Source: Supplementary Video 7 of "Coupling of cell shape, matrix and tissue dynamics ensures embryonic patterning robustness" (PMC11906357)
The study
The authors examine how two cell types of the mouse blastocyst inner cell mass (ICM), epiblast (EPI) and primitive endoderm (PrE), which start out intermingled, come to be arranged in the tissue. They track cells in whole blastocysts and in ICMs isolated by immunosurgery (outer trophectoderm cells removed), and perturb candidate factors.

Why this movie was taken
It is a drug experiment testing the role of the polarity kinase aPKC. One ICM isolated from an E3.5 blastocyst is cultured with the inhibitor Gö6983 (5 µM in the methods). Green is Pdgfra H2B-GFP, a nuclear reporter of PrE fate; magenta is H2B-mCherry, expressed in all nuclei, so GFP-low nuclei look magenta and those with both signals can look pale. Single panel, spinning-disc microscopy, one frame every 20 min. The printed clock (h:min) runs from 00:00 (stage E3.5 + 3 h, after immunosurgery) to 10:40. Whether frames are single planes or projections is not stated. No untreated control is shown. Scale bar 20 µm.

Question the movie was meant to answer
When aPKC is inhibited, where are the GFP-high and GFP-low cells within the isolated ICM, and how do their positions change over time?

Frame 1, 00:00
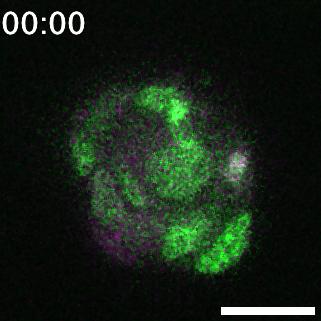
The inner cell mass holds two sister lineages at this stage: epiblast, which will build the fetus, and primitive endoderm (PrE), which will form an epithelium over it and later the yolk sac endoderm. In intact blastocysts, FGF signalling biases cells toward PrE, the fates arise intermingled, and PrE cells then collect at the fluid-facing surface, where aPKC becomes enriched at their exposed apical side. Immunosurgery removes the trophectoderm, so the whole outside of this cluster becomes free surface that PrE would be expected to cover. Gö6983 tests whether PrE cells need aPKC activity to reach that surface or to stay there, although the drug also inhibits other PKCs.

At the start, the cells are only partly sorted. Strong Pdgfra reporter marks several nuclei at or near the surface, one of them elongated along the edge, but intermediate-level nuclei also lie deep in the cluster. GFP-low cells, with only faint H2B-mCherry, occupy part of the interior and also reach the margin. Fate is probably still being resolved in the intermediate cells, and stable H2B-GFP can outlast promoter activity. One small, compact nucleus at the edge carries both signals; its chromatin may be condensed by mitosis or by death, which one frame cannot distinguish.

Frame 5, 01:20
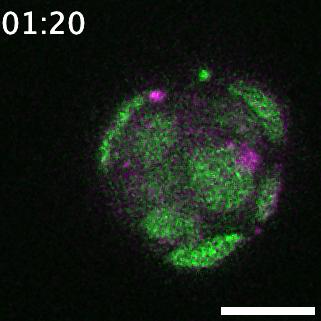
The strongest Pdgfra-reporter cells are holding the free surface and flattening against it, despite Gö6983. Their nuclei now lie as elongated profiles along the margin, most clearly the thin arc on one flank, which has drawn out from roughly 11 by 4 µm at 00:20 to about 19 by 3 µm, as if the cell is spreading to cover exposed surface. So being at the surface does not, this early, visibly require full aPKC activity, though PrE cells were there at the start and the inhibitor may need longer to show its effect. The marginal nuclei have shifted together by roughly 35° in one rotational direction, so the cluster probably turned as a whole rather than each cell migrating.

Sorting remains incomplete: large, rounded reporter-positive nuclei persist inside, with no clear move outward. A small GFP body just outside and a compact H2B-mCherry body at the margin are probably apoptotic remnants, perhaps from immunosurgery. Where the compact, doubly labelled nucleus lay, an elongated, rim-like nucleus about 11 µm long with weaker mCherry was present by 00:40, and a dimmer one lies there now. Chromatin reopening after mitosis would look like this, but an mCherry-positive body that appeared just inside at 00:40 could instead be the compact nucleus, so its fate stays open.

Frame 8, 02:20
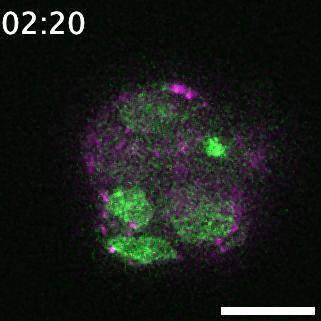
The PrE covering of the visible surface has become less complete. Of the strongly Pdgfra-reporter-positive cells lining the cluster at 01:20, only one clearly keeps a flat nucleus at the free edge; the thin arc and the elongated nucleus on the opposite flank are gone from view. If those cells rounded up or slipped inward, that would fit a need for aPKC to hold PrE cells at the surface. However, no inward move can be followed, and the remaining nuclei shift together in the same rotational direction as before, so turning or tilting of the cluster could have carried them out of focus. The earlier arc is therefore weaker evidence of stable spreading than I suggested.

Rounded reporter-positive nuclei remain beneath the surface, one now close to the margin, probably through rotation. A compact, intensely GFP-positive body has appeared inside: condensed mitotic chromatin, a dying nucleus or displaced debris. Small H2B-mCherry specks between cells are probably nuclear fragments.

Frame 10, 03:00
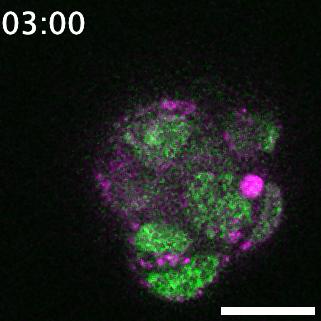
The strongest Pdgfra-reporter cell is still at the free surface, but its nucleus is slightly less flat, about 7 rather than 6 µm thick, and bulges outward, making the cluster's outline more lobed. This could reflect weaker spreading or tension under Gö6983, or only a tilted nucleus: the cluster has turned back by about 25° since 02:20, against its earlier direction, so nuclei are seen from a changed angle. Its reporter-high neighbour stays just beneath, with no clear outward move. On the adjacent flank, the curved nucleus with weaker reporter, clear at 02:00 and faint at 02:20, is distinct at the margin again. The surface therefore holds cells of different reporter levels, and the gap in covering at 02:20 probably came partly from what lay in focus.

Beside the curved nucleus, an irregular H2B-mCherry patch has given way within 20 minutes to a smooth, round body about 5 µm across. It is probably a pyknotic nucleus or engulfed remnant, rounding up or coming into focus. Its lack of GFP does not establish epiblast origin: mCherry resists acidic phagosomes better than GFP, which could also explain the specks between the two bright nuclei. The compact GFP body dimmed, then disappeared, with no visible daughter nuclei, so its nature stays open.

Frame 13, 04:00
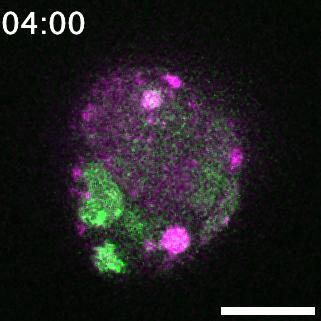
Some reporter-positive cells are probably passing through mitosis. Two large nuclei that looked coarsely mottled at 03:00, the bulging surface nucleus and a deeper one, collapsed within 20 minutes into bright, irregular clumps, the deeper one plate-like, about 10 by 5 µm. Chromatin condensation concentrates H2B-GFP, so this brightening need not mean stronger Pdgfra expression. At 03:40 a smooth, compact GFP mass about 6 by 5 µm lay beside the H2B-mCherry sphere near the opposite margin; it could be chromatin from the deeper cell, but the link is uncertain. No daughter pair can be followed, so death remains possible. The bulge I linked to weak spreading or tension may instead have been rounding before division.

Another irregular GFP-bright clump now sits at the free edge, but its link to the earlier ones is unclear. The neighbouring reporter-high cell, formerly just beneath the surface, now reaches the margin. The cluster resumed its original direction of turning, by about 30–40° in the last hour, and this probably contributed, so the change does not establish active sorting under Gö6983. Reporter-high cells occupy one flank, while weak or GFP-low nuclei fill much of the section, leaving PrE coverage incomplete here.

A smooth, compact body carrying both signals has formed near the opposite edge, probably a pyknotic nucleus; large round H2B-mCherry bodies are also present.

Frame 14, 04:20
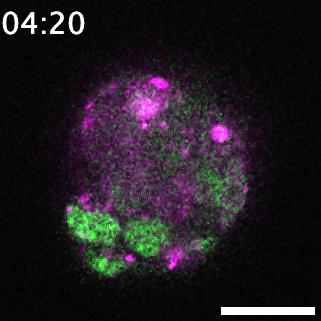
The Pdgfra-reporter-high cells remain grouped on one flank under Gö6983, with no sign yet that they are spreading around the cluster. The largest has slipped back along the margin, against its travel up to 04:00, and its long nucleus now lies end-on to the free surface. Marginal H2B-mCherry bodies elsewhere shift in the same rotational sense, but the whole cluster turned back by only about 5°, so tilting probably accounts for much of the change in how this nucleus lies.

A second large, mottled reporter-positive nucleus is now clear beside it, just beneath the surface, where only faint GFP lay at 04:00. It probably came into focus; so rapid a rise in reporter expression is unlikely. Both nuclei look like interphase, and no convincing daughter pair appears, so division is still unproven. The edge clump has become smaller, dimmer and patchy, which fits chromatin reopening after mitosis as well as fragmentation or loss of focus.

The large H2B-mCherry sphere is gone, with irregular pieces nearby, suggesting apoptotic breakdown or an altered focal view. The doubly labelled body has broadened, leaving its pyknotic identity less certain.

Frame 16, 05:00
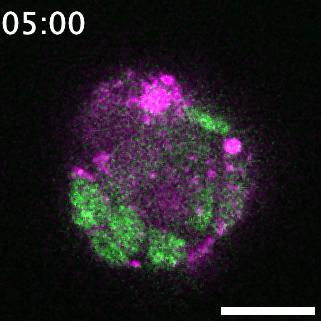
Under Gö6983, Pdgfra-reporter-high cells are now lined up along the free surface, with GFP-low and weaker-reporter nuclei beneath them. Four nuclei that were separate on one flank at 04:40 now form a nearly continuous arc, in which a small nucleus at the edge overlaps its larger inner neighbour. The outermost has gone from end-on to lying along the margin, and the surface is less lobed, so these cells may be packing together and sharing the edge. Turning or tilting could produce the same arrangement: the nucleus at the far end of the arc appeared within 20 minutes, too quickly for new reporter expression to be likely.

A flattened reporter-positive nucleus also lies on the opposite flank, where GFP was faint, so my impression that these cells were confined to one side was partly a matter of focus. Complete aPKC dependence of surface occupancy is not supported here, but coverage still has gaps.

The edge clump had become a rounded, textured nucleus about 6 by 5 µm by 04:40 and is probably the small edge nucleus of the arc. Condensed chromatin reopening into a small nucleus suggests a cell leaving mitosis under the inhibitor rather than dying, though no sister can be identified. The doubly labelled body is now mainly mCherry-bright amid small fragments, making cell death more plausible again.

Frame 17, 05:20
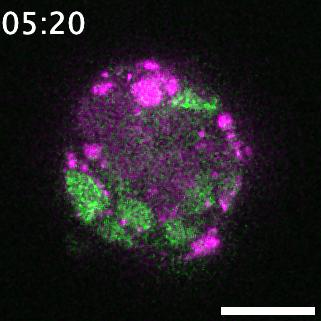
The Pdgfra-reporter-high cells are keeping the free surface under Gö6983, but the arc they form is less of a continuous lining than it looked. The outermost cell still lies along the margin, its nucleus now a compact, smooth oval. The overlapping pair in the middle of the arc has come apart again, a smaller nucleus at the edge and a larger one deeper, so reporter-positive cells are two deep there. No condensed chromatin appeared in these 20 minutes, so a changed view explains the pair better than a new division. The third nucleus is dimmer, with faint GFP haze outside it, so tilting or loss of focus is likelier than a fall in expression or an inward move.

The flattened cell on the opposite flank persists, shifting with its mCherry neighbours as the cluster turns. GFP-low nuclei still fill the centre.

An elongated, GFP-negative body at the margin has brightened in H2B-mCherry. Like the other bright peripheral pieces, it may be a dying cell or a trophectoderm remnant from immunosurgery, so it should not be counted as surface epiblast.

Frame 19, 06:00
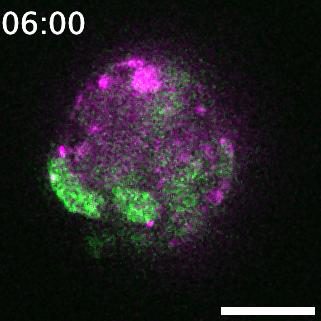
Under Gö6983, the outermost Pdgfra-reporter-high cell still spreads along the free surface: its compact nucleus has become a long, curved profile hugging the margin, mostly in the last 20 minutes. Its neighbour first appears round, then broader, with faint GFP outside it, so it may lie beneath another reporter-positive cell rather than at the surface. Flattening therefore seems possible with aPKC inhibited, although tilt could also lengthen a nuclear profile.

The opposite flank is less stable. At 05:40 a rounded body about 9 µm across, with weak, rim-like GFP, bulged from the cluster beside a deep cleft; by 06:00 it had vanished and the outline was smooth. This may be a blebbing, dying or loosely attached cell, or one that moved out of focus. The flattened reporter-positive nucleus there can no longer be identified, so I cannot say whether it was the bulging cell.

The elongated mCherry-bright body also disappears, probably by detaching or leaving focus. GFP-low nuclei still fill much of the interior, and no inward movement of reporter-high cells can be followed.

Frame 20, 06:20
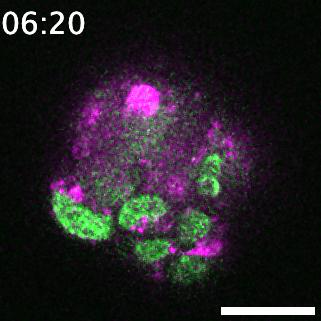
Under Gö6983, the Pdgfra-reporter-positive cells on one flank are stacked rather than forming a single surface lining. The outermost cell keeps its elongated nucleus at the margin, but its neighbour is now clearly buried, with another reporter-positive nucleus outside it, as I suspected at 06:00. Two more lie alongside, one deeper and one at the edge. Where there was only GFP haze, several nuclei sharpened together within 20 minutes, so tilting or refocusing probably revealed them. Stacking could mean incomplete sorting, or an oblique cut through a surface layer.

The buried neighbour's nucleus is indented around H2B-mCherry fragments, suggesting that this cell has engulfed apoptotic debris, as ICM cells are known to do. On the opposite flank, two adjacent GFP bodies about 5 µm across appear, one crescent-shaped. That favours marginated chromatin in a dying cell, though new daughter nuclei remain possible.

GFP-low or weak-reporter cells still fill the interior and reach the margin away from the stack.

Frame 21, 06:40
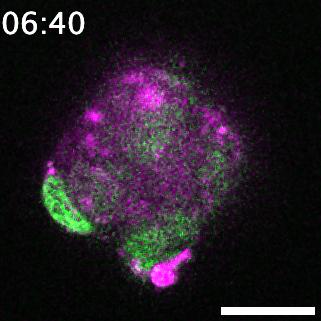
Under Gö6983, the outermost Pdgfra-reporter-high cell stays flat against the free surface: its nucleus keeps its length of about 15 µm and curves with the margin. Its profile is slightly thinner than 20 minutes ago, roughly 5 rather than 6–6.5 µm, but nuclear tilt could account for so small a change, so further spreading is not established.

Its reporter-positive neighbours have blurred into one haze, separated from it by a notch. As the large H2B-mCherry sphere and the paired GFP bodies also fade, focus or tilt probably changed, so I cannot tell whether the stack resolved into a layer. The paired bodies remain unidentified.

An H2B-mCherry-bright body with a round head about 5 µm wide and a tail now protrudes beyond this group. It is probably the wedge seen between reporter-positive nuclei at 06:20, moved with the cluster's turning. Its tadpole shape could mean that dead-cell material is being squeezed out between cells, although a new focal view of attached debris would look similar.

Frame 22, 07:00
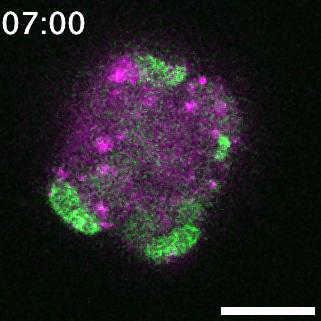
Under Gö6983, Pdgfra-reporter-high cells now occupy separate stretches of the free surface, while GFP-low or weak-reporter nuclei fill most of the interior. Where the stack had blurred, one elongated nucleus about 12 µm long lies along the margin with fainter reporter signal beneath it. Another marginal nucleus has appeared on the opposite flank. It emerged within 20 minutes from almost no signal, so turning or a focus change probably revealed it, rather than new expression or outward migration. Surface occupancy therefore looks possible with aPKC inhibited, and this section has the brightest GFP more concentrated at the rim than any so far, but wide gaps remain and the weak reporter signal inside leaves sorting unresolved.

The outermost nucleus, about 14 by 6 µm, now has a brighter and a dimmer half. Tilt or two overlapping nuclei could explain this.

The tadpole-shaped H2B-mCherry body is gone, either shed or out of focus. A small, GFP-bright body near the margin could be a nuclear fragment or the edge of a nucleus.

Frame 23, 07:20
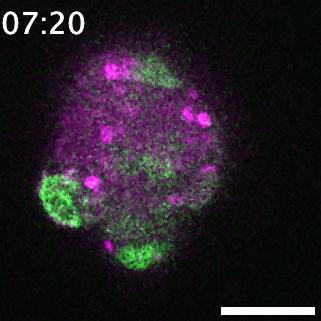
Under Gö6983, the two most conspicuous Pdgfra-reporter-high cells still hold the free surface, but now as separate bulges rather than a flat, continuous lining. The outermost nucleus has broadened from about 6 to 9 µm, with a coarse network of chromatin, and its neighbour is shorter and juts outward across a deep notch. Weaker spreading or cell-cell cohesion could produce this, as could a nucleus tilting to show its broad face. The outermost profile now looks more like one nucleus, so tilt is likelier than the overlapping pair I suggested at 07:00.

The neighbour and the H2B-mCherry bodies shift in the same rotational sense, so the cluster is still turning. The opposite marginal nucleus dims and the small GFP-bright body disappears, while a patchy, weakly reporter-positive nucleus becomes clearer deep inside, probably through focus. Its presence suggests that sorting is incomplete. A compact mCherry fragment sits in the notch, probably dead-cell debris.

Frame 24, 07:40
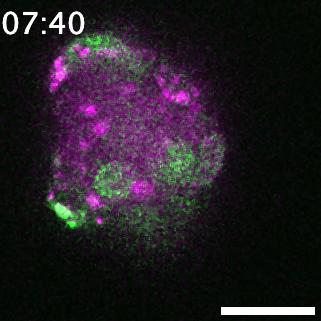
Under Gö6983, Pdgfra-reporter-positive cells still sit both at the free surface and inside, so sorting remains incomplete. Where the broad outermost nucleus was, a compact GFP-bright clump about 7 by 3 µm now lies along the margin, strong in both reporters. If it is the same cell, the coarse chromatin network at 07:20 may have been prophase rather than the tilt I favoured, and the clump an edge-on mitotic plate. Its uneven lumps also fit pyknosis, and no daughters are visible.

The bulging neighbour has gone, leaving faint haze, while a rounded, moderately reporter-positive nucleus appears beneath the clump and another deep one sharpens. A change of focal view explains this better than inward migration. On another stretch of surface, a thin reporter-positive cap hugs the margin. It and the marginal mCherry fragments shifted in the same rotational sense, so the cap may be the weaker nucleus carried round by turning, not new spreading. The strung-out fragments beside it are probably dead-cell debris.

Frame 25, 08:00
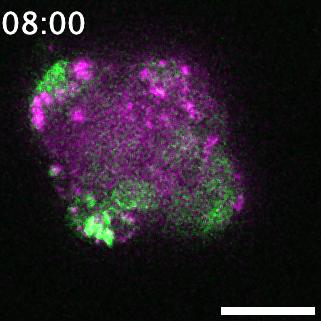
Under Gö6983, Pdgfra-reporter-positive cells remain at several places on the free surface, carried there mainly by the cluster's rotation. The cap, its string of H2B-mCherry fragments, the bright clump and the reporter-positive nucleus beneath it have all turned in the same sense, by roughly 20–30° in 20 minutes. The cap's cell, now further round the margin, shows a shorter, brighter, mottled nucleus; a changed view explains this better than rising Pdgfra expression.

The chromatin in the clump has not separated into daughters. It has gone from a narrow bar to a lobed mass about 7 µm across, with smaller GFP patches and mCherry specks around it. An edge-on metaphase plate turned toward us could look like this, but the uneven lobes make a fragmenting, dying nucleus at least as likely.

Across a notch from the clump, a broad reporter-positive area reaches the margin. It may be the bulging neighbour I called gone, returning to focus. GFP-low or weak-reporter cells still fill much of the interior.

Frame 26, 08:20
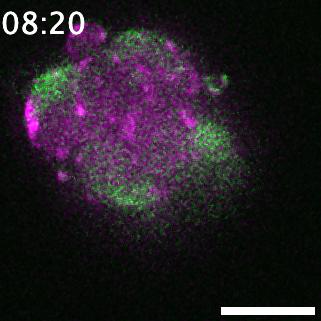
Under Gö6983, Pdgfra-reporter-positive cells now appear at four separate stretches of the margin around a mostly GFP-low interior, a more sorted-looking section than at 08:00. A tilt of the cluster probably accounts for this better than migration. The cap cell and the H2B-mCherry strip beside it barely turned, so in-plane rotation has slowed, while the bright clump vanished and left diffuse haze beyond the visible edge. The nucleus that lay beneath the clump now seems to border the surface, but mainly because its outer neighbour left view. Gaps in coverage remain, and weak reporter signal persists deeper inside.

The clump gave no visible daughters, so mitosis or death stays undecided. Two bodies now protrude from the cluster: a rounded, GFP-low, mCherry-positive one about 8 µm across, and a GFP-rimmed ring of 4–5 µm. Both could be dying or loosely attached cells, the ring perhaps with marginated chromatin. The larger one is not good evidence of epiblast being extruded, since it may simply have tilted into focus.

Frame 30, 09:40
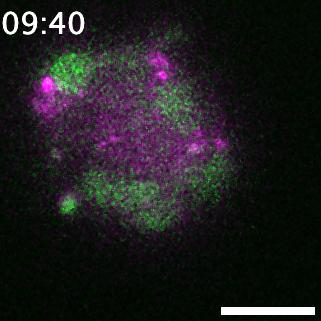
Under Gö6983, Pdgfra-reporter-positive cells still occupy much of the visible periphery around a mainly GFP-low interior. On the lower flank, overlapping reporter-positive nuclei now form a band about 20 µm wide, partly two deep, so they are grouped near the surface without a clear single-layered lining. The band sharpened mostly within the last 20 minutes, so refocusing or turning is likelier than new recruitment or expression.

The cap cell stays at the surface, but its nucleus is rounded, about 8–9 µm across, rather than flattening. It and its H2B-mCherry strip shifted about 10 µm by 08:40 while other landmarks barely moved, then slowed. That is fast for crawling, so tilting or local deformation is more plausible. The strip has become a bright bead with diffuse material, consistent with dead-cell breakdown.

Both protruding bodies disappeared by 08:40, shed or out of focus. A round GFP-bright body about 4 µm across now lies outside the cluster, probably an apoptotic fragment.

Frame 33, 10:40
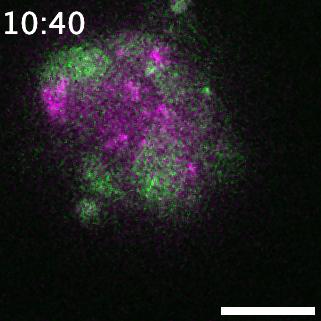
At the end of the movie, Pdgfra-reporter-positive cells under Gö6983 lie in patches around the periphery and also below it, without a continuous single-layered covering. The cap cell's rounded nucleus became a profile about 15 µm long against the free surface by 10:00, as though spreading. By 10:40 that profile looks more like a broad oval nucleus with a dimmer one beside it, so overlapping neighbours or tilt are likelier than one flattened cell.

The lower band broke into patches. One large, rounded nucleus, about 10 µm across, now reaches inward among GFP-low nuclei, with only haze outside it. It could have lost surface position, but no inward path can be followed and focus shifted too.

Dead-cell material is probably still breaking up: the H2B-mCherry bead became an irregular patch, and the external GFP body persists but is dimmer.

The brightest reporter signal is not concentrated at the surface: the outer 7 µm holds about 0.9 times the share expected from its area. In the untreated isolated ICM of the same study (Supplementary Video 1), that ratio is about 1.5–1.6 by 10:00–11:40, with bright nuclei lining most of a GFP-low core. This comparison favours impaired surface sorting or retention with aPKC inhibited. It rests on one ICM of each kind, without cell tracks, and blur in this section also weakens the rim.

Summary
In the ICM, PrE cells normally gather at a fluid-facing surface, with aPKC enriched apically, leaving epiblast inside. Immunosurgery makes the whole outside available to PrE: E3.5 ICMs isolated this way were completely enveloped by PrE after 24 h in earlier work (PMC5680175). Gö6983 tests whether this arrangement needs aPKC, though it also inhibits other PKCs. At 00:00 sorting was partial: Pdgfra-reporter-positive nuclei lay both at the margin and deep inside. Around 03:20 two of them condensed, probably entering mitosis. By 04:00 the strongest were grouped on one flank. From 05:00 to 06:20 several lined or stacked beneath that surface, and the outermost nucleus lay elongated along it. Rim concentration peaked at 07:00 but did not last. By 10:40 dimmer positive patches lay around and below the periphery of a largely GFP-low interior, with gaps and one large positive nucleus reaching inward. Bright H2B-mCherry bodies, probably mostly dead-cell remnants, were frequent from 03:00. The cluster turned back and forth and probably tilted, which explains many abrupt position changes; no cell was followed convincingly inward or outward.

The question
Partly. With aPKC inhibited, GFP-high cells were often at the surface (00:00, 06:20), but also beneath it (00:00, 06:20, 07:40). GFP-low cells filled much of the interior and reached the margin between them (04:00, 07:40). No lasting surface enrichment developed: the outer 7 µm held the brightest GFP at about 0.8 times its area share in the first two hours, about 1.0 from 04:00 to 07:40, and 0.9 at the end. In the untreated isolated ICM of the same study, the same ratio rose from 1.2 to about 1.6 by 08:00–09:40, bright nuclei came to line most of the rim, and the brightest GFP strengthened by about a quarter, whereas here it weakened by a similar proportion after 08:00. This favours impaired sorting or surface retention, and perhaps weaker PrE maturation. The limits are one ICM each, a treated ICM that began less sorted, and late blur that also dims mCherry. How individual cells moved is not answered; tracked 3D data from several ICMs are needed.

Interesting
1. Reporter-positive cells may clear dead neighbours. One nucleus was indented around H2B-mCherry fragments (06:20), suggesting engulfment, which is known in mouse blastocysts (PMC8085119). Confidence is low to moderate, because debris could lie above or between cells. Bright mCherry fragments also occur in the untreated ICM, so debris alone is not a drug effect. Membrane labelling, cleaved caspase-3 and an acidic-compartment dye in 3D would test this, with vehicle controls showing whether the drug raises death.

2. The cluster turned repeatedly and reversed: about 70° one way by 02:20, back by about 25° by 03:00, then about 45° backward between 07:20 and 08:20. Turning is fairly certain; its cause is not. The reversals suggest passive rocking more than steady surface traction. Fiducial beads, 3D tracking and actomyosin inhibition could separate these, and subtracting rotation would reveal real sorting.

3. Condensed chromatin had different outcomes. An edge clump at 04:00 reopened into a small textured nucleus by 04:40, suggesting that cells can leave mitosis under the drug. Another surface nucleus looked coarse at 07:20; a compact clump lay there at 07:40, became lobed with fragments around it by 08:00 and left view without visible daughters, so delayed mitosis or apoptosis is possible. Confidence is low, since identity was not tracked. Faster 3D imaging with a spindle marker and caspase reporter would decide.

